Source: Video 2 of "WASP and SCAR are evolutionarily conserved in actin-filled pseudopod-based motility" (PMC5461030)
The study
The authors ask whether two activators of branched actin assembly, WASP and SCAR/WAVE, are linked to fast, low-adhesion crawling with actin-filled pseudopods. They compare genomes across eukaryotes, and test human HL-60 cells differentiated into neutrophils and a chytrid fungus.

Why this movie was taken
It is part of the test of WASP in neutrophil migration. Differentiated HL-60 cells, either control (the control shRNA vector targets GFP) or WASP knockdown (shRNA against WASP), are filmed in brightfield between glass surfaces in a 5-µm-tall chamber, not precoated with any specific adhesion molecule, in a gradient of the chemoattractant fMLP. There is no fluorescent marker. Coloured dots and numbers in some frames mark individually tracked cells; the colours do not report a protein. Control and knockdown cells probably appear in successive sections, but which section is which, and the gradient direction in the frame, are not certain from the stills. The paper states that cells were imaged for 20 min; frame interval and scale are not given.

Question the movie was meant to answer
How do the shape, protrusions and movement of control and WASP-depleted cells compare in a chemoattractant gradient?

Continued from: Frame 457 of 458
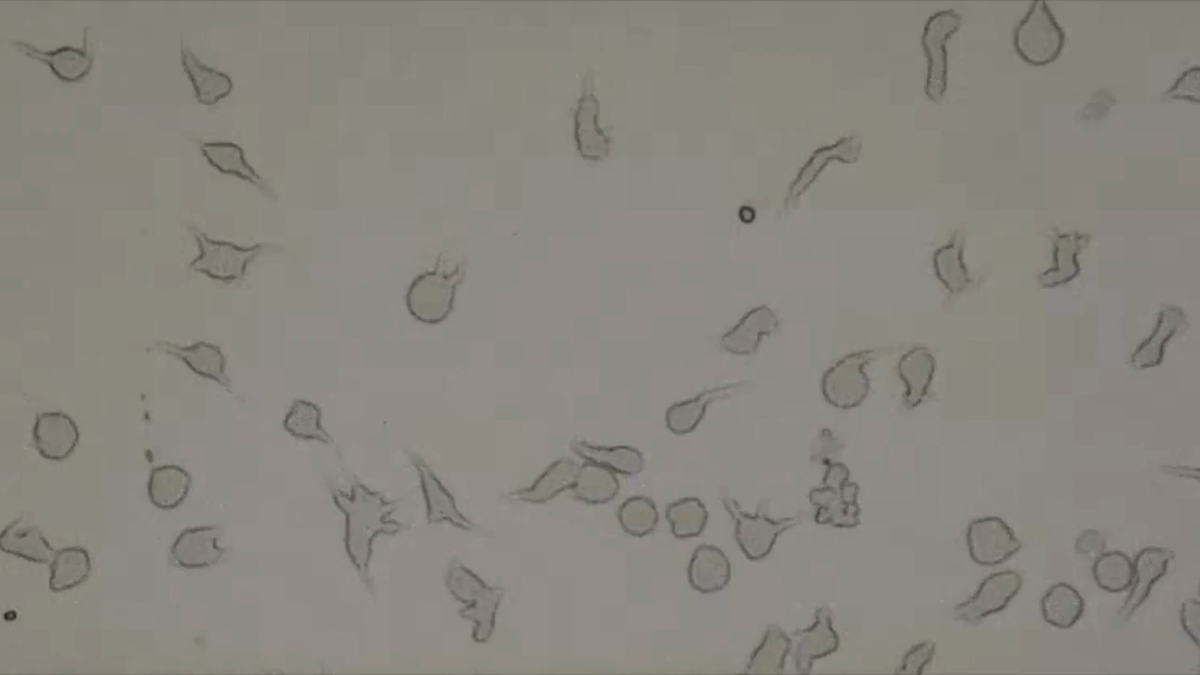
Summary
Differentiated HL-60 cells crawl in a confined gap by assembling branched actin at a front, which WASP and SCAR/WAVE can promote through Arp2/3, while myosin II contracts the rear. fMLP signalling is known to bias where that front forms; none of these molecules is labelled here. Times are frame numbers; each section holds 47 images, so one step is about 26 s if a section spans the stated 20 min.

The first population, titled as control, starts mainly in a band beside open space (frame 90). By frames 98–99 cells remodel fronts, and by 146 many crawl into the open area; the far half of the view goes from about 1% of the cell area to about 30% by 198. Through 189–228 some cells leave the view, pause and restart, or turn, while others stay compact. The next title fills 231–317.

WASP-knockdown cells appear at 319, many as smooth discs. During 325–367 a minority builds broad fronts and crawls, while others extend processes without travelling. Some restart, re-aim or reverse at 388–451. By 457 discs, spiky cells and a few elongated cells coexist.

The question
Partly answered. Control cells more often combine a broad front with a narrow rear and crawl several body lengths toward open space (146, 189, 224). Knockdown cells include more stationary discs (319, 359, 457) and cells whose processes do not produce travel (367, 457). Among cells isolated enough to follow, about 44% of ten-step stretches exceeded one body length in controls (15 cells) and about 12% in knockdown (23 cells). Counting each cell once weakens this: 8 of 15 against 7 of 23 ever did so. Independently, ten steps later 38–45% of cell-covered ground was still covered in controls, against 49–59% in knockdown. Nearly all travelling stretches in both sections led toward the open area, so pseudopods, steering and restarts survive in some (334, 359, 388) and fMLP sensing is probably retained, though the gradient direction is unconfirmed. Migration is thus impaired, not abolished. Knockdown cells began more scattered and less crowded, and without replicates or rescue this movie cannot assign the difference to WASP; other in-vitro studies of WASP-deficient neutrophils disagree on a migration defect (PMC8719638).

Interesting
1. Knockdown cells often bear thin processes on immobile bodies (11, 32, 42; also 19, whose process keeps swinging from 334, and 12 later). Linear actin bundles might replace broad branched networks: Dictyostelium lacking both SCAR and WASP make formin-driven filopods instead of pseudopods (PMC5800805), although here only WASP is reduced. Local sticking might also hold tips. The pattern is clear, but its cause is uncertain and controls had thin tails too. Image actin and Arp2/3, inhibit formins, and coat the glass to block adhesion.

2. Knockdown cells divide into crawlers, stationary cells that keep probing, and a few persistently smooth discs such as 15, 28 and 29 (359–457). Residual WASP or uneven differentiation could explain this; I am moderately sure of the split. Measure WASP and a differentiation marker in each tracked cell, and test rescue and SCAR/WAVE co-depletion.

3. Contact delays crawlers: a control pair stays tethered until about 228, and a knockdown pair presses together and loses ground by 451. Membrane adhesion or mutual front inhibition could act. Contact is clear, causation is not. Compare speeds before and after contact at different densities, imaging actin and blocking integrins.

